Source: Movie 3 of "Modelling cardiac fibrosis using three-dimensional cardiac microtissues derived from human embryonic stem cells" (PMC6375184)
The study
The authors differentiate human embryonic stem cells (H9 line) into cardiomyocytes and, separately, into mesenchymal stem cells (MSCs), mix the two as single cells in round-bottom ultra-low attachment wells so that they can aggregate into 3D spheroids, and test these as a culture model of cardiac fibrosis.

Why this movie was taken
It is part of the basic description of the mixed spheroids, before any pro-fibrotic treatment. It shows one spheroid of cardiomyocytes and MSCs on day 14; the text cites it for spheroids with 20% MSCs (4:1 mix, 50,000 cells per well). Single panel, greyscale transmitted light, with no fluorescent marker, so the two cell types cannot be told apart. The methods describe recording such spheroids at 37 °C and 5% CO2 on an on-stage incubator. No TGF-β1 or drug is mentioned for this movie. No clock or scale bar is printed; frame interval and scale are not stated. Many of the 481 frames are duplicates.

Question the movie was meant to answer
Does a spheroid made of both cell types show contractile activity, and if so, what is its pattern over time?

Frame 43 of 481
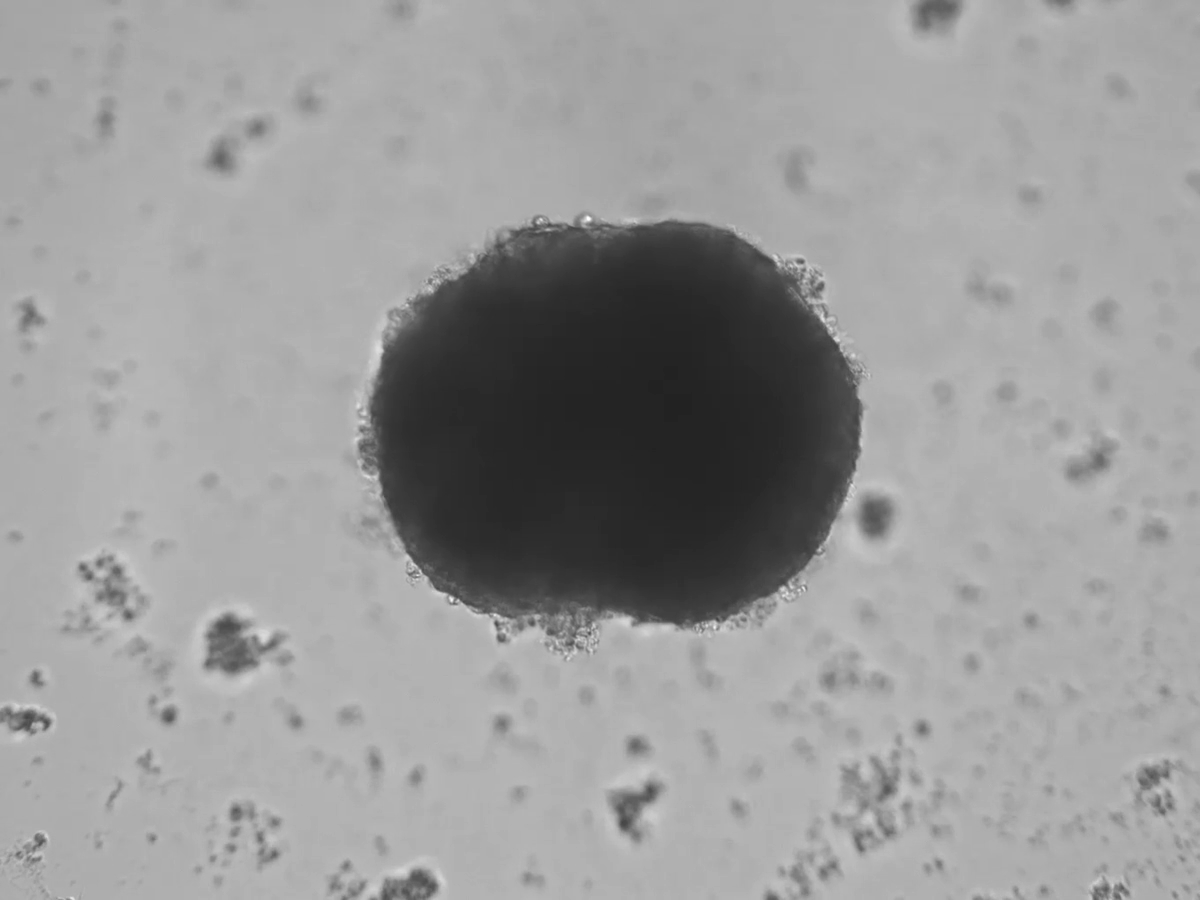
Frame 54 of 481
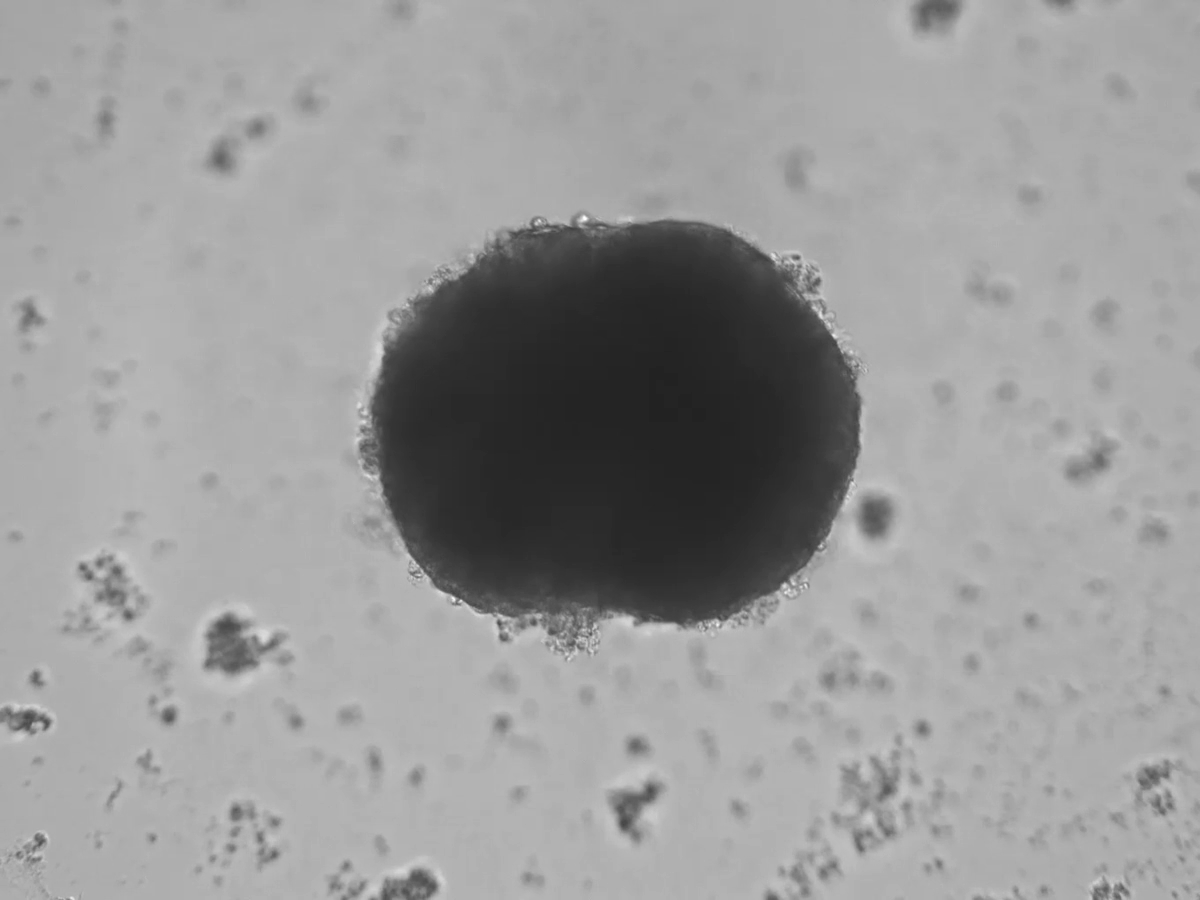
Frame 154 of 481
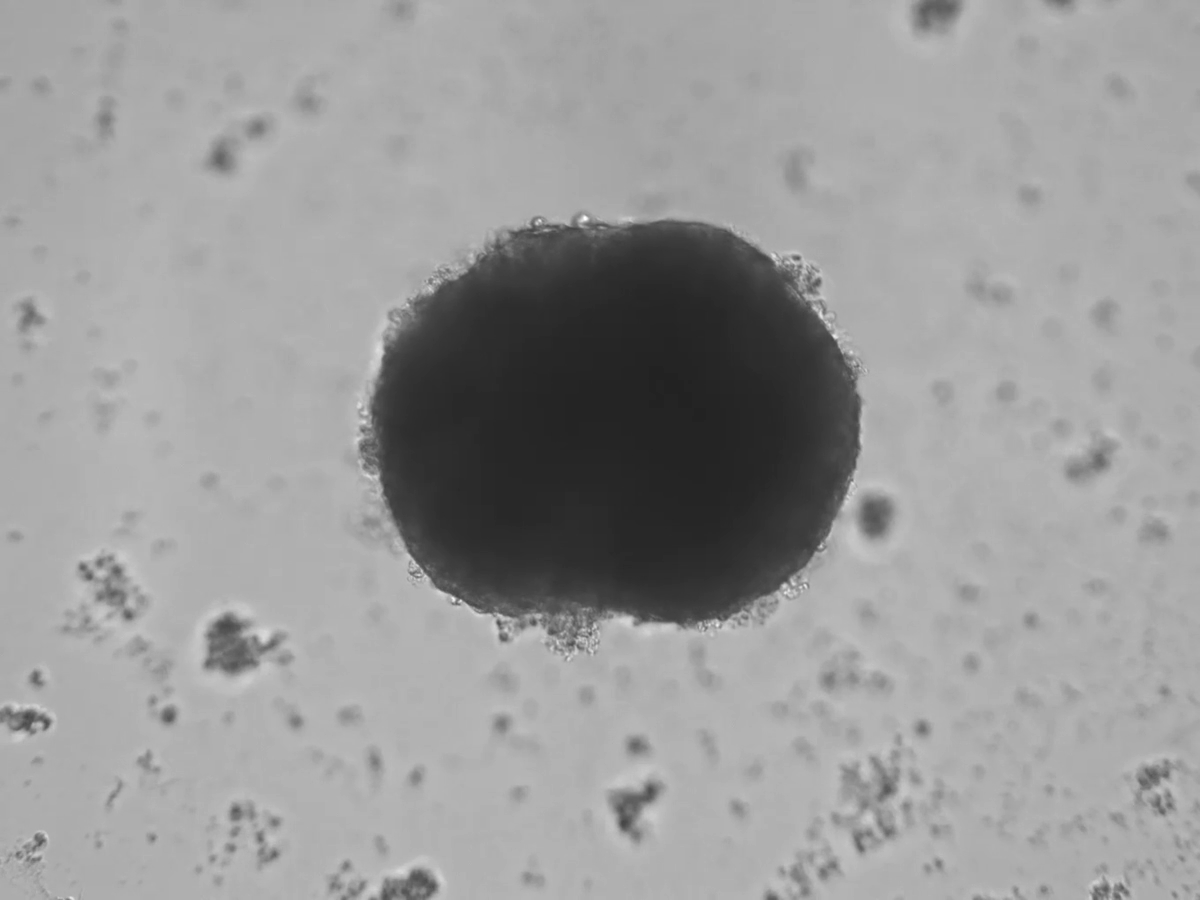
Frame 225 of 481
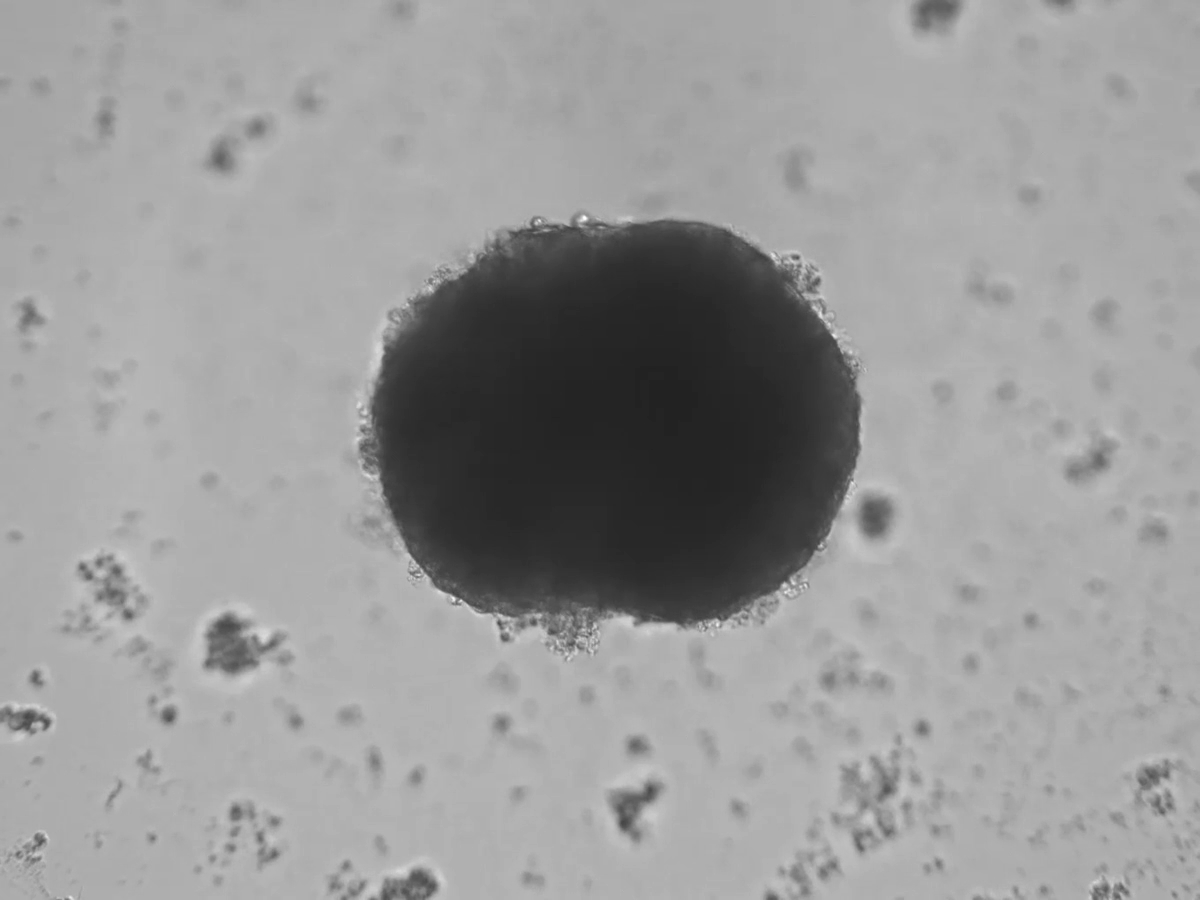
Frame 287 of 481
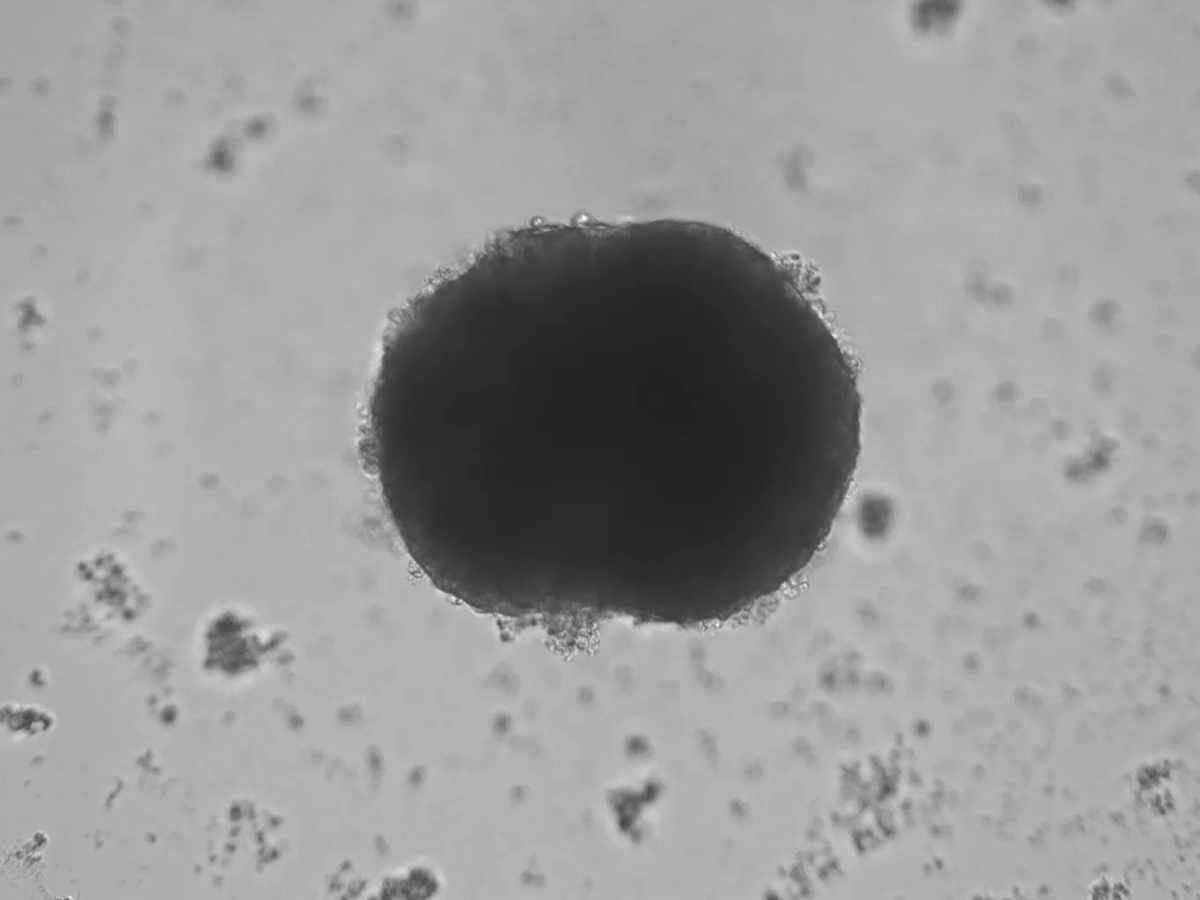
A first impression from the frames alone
The mixed spheroid beats in a fixed bigeminal pattern: every activation is a locked doublet, with no singles or triplets. Seen: the kymograph shows nine W-shaped events, each with two displacement peaks about 5-7 frames apart and more than forty frames of rest between events. The last event is cut off by the end of the movie. In the pairs compared in the notes, the second peak is smaller and begins before the first has relaxed. Established: stem-cell-derived cardiac tissue often beats as evenly spaced single twitches; early second beats can come from afterdepolarisations, re-entry or a second focus. Inference: something reliably triggers exactly one extra contraction, then the tissue becomes refractory or the trigger ends. Random afterdepolarisations would be expected to fail or repeat sometimes. A single re-entrant or echo beat along a slow path, or stretch of one region by another triggering it, would fit this reliability better. Another possibility is one long contraction whose rim movement is briefly reversed by a region pulling the other way. The background mentions contractile activity but not a doublet.

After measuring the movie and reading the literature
Double beat is the paper's own TGF-β1 trace
The heart-cell ball does contract in two steps at every beat, but the film labelled untreated is the same recording as the film labelled TGF-β1-treated, and the paper already plots double-peaked beating under the TGF-β1 label.

Two tests that the biological claim needs could not be run: voltage or calcium recording, to show whether each event holds one or two activations, and a genuine film of an untreated mixed spheroid, which the deposit lacks. Mechanism and the effect of TGF-β1 are therefore untested, and everything below concerns one spheroid.

The first reader was right that this spheroid contracts in two steps. All 8 of 8 complete events are doublets, with a ninth cut off by the end of the file. Peaks lie 6-7 frames apart in cycles of 53-57 frames. The movement is present in tracking windows around the rim, absent from debris, and not made by repeated frames.

The two steps differ by place. The left rim relaxes to 8-22% of its first displacement and contracts again; much of the right side holds 69-83% and only dips. The left side suggests an early second activation; the right side would equally fit one long contraction with a notch. The second rise resembles the first only partly (cosine 0.84) and mostly undoes the dip (-0.95), so I put these near even. The first reader's preference for an echo beat is untested.

The firm result comes from the paper's other movies. Movie 4, labelled TGF-β1-treated, is the same recording as this one. In 100 of 100 moving frames the best match is the same-numbered frame, closer than any frame of another beat; traces correlate at 0.99984, and debris texture at 0.992 against about zero for the other three movies. One recording therefore stands under two opposite treatment labels.

Fig 5a points to which label is right. Its TGF-β1 still is, by eye, this spheroid with this debris, and the trace beside it has 6 of 6 multi-peaked events; the control is another spheroid with 4 of 4 single peaks. The text calls untreated mixed spheroids regular. I infer that the treated film was placed in the untreated slot; the reverse is not excluded. One measurement sits awkwardly: peak spacing in the printed trace is about 0.15 of a cycle, against 0.11-0.125 here, so it may come from another region or stretch.

Double-peaked beating is thus already plotted in the source paper, as a TGF-β1 phenotype, though not described as a doublet. The other three movies give one peak per beat, but none is a mixed spheroid by label. Related papers report altered rate, relaxation and capture with TGF-β1 or myofibroblasts. The practical lesson is about the record: Movie 3 should not be used as evidence on untreated spheroids until its label is checked.

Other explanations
(1) Kymograph, codec or duplicate-frame artefact: tested and against; 0.02. (2) One long contraction with a notch or counter-pull: about 0.45. For: much of the right rim holds 69-83%; the overall relaxation between peaks is about half of the first rise (5.5 of 10.9); the second rise largely reverses that dip (cosine -0.95). Against: the left relaxes to 8-22% and recontracts. The parallel fields at the two peaks (0.97-0.99) do not separate this rival from a second activation; rise 1 against rise 2 is 0.84 and relaxation 1 against 2 only 0.65, so the two steps are not identical. (3) Among second activations (afterdepolarisation, echo/re-entry, second focus): not separable here; needs voltage or calcium imaging, which cannot be run. (4) Untreated label correct, Fig 5a and Movie 4 wrong: 0.1-0.15, not excluded.

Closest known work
Nearest: PMC6375184, the source (passages opened): same spheroid by eye and double-peaked trace, attributed to TGF-β1. Left as new: only that the 'irregular' beating is, in this film, a regular doublet with a left-right difference in relaxation, and that the film carries two labels. PMC7290967 (passages opened): TGF-β1 in human cardiomyocyte-fibroblast microtissues raises rate, lowers amplitude, shortens relaxation; arrhythmic contractions only occasional; no doublet in the passages read. PMC10480244 (passages opened): human myofibroblasts prolong repolarisation, raise spontaneous rate and cause loss of 1:1 capture in stem-cell cardiomyocytes. PMC12900431 (passages opened): phase resetting measured in cardiomyocyte spheroids; the bigeminy in the passages read is in patient ECGs. PMC4637158, PMC6219578 (abstract openings only): ectopic beats from re-entry in fibrotic or infarct regions in models.

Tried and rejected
Rejected: line artefact, repeated frames inside events, drift. Withdrawn from my earlier draft: parallel fields at the two peaks as evidence for a second activation, because a sustained plateau gives the same. Went against my reading: the published TGF-β1 trace, read by eye, has peak spacing of about 0.15 of a cycle (23-27 of about 168 px), against 0.111-0.125 in the movie, and its second peak is often the taller. It may be another region or stretch; I did not reproduce it, so the link of trace to this film rests on the matching still, the Movie 4 label and the double shape. Timing in seconds was not assigned (no clock; only decoded frames available). Many rim windows move outward at peak, so displacement is not read as shrinkage.

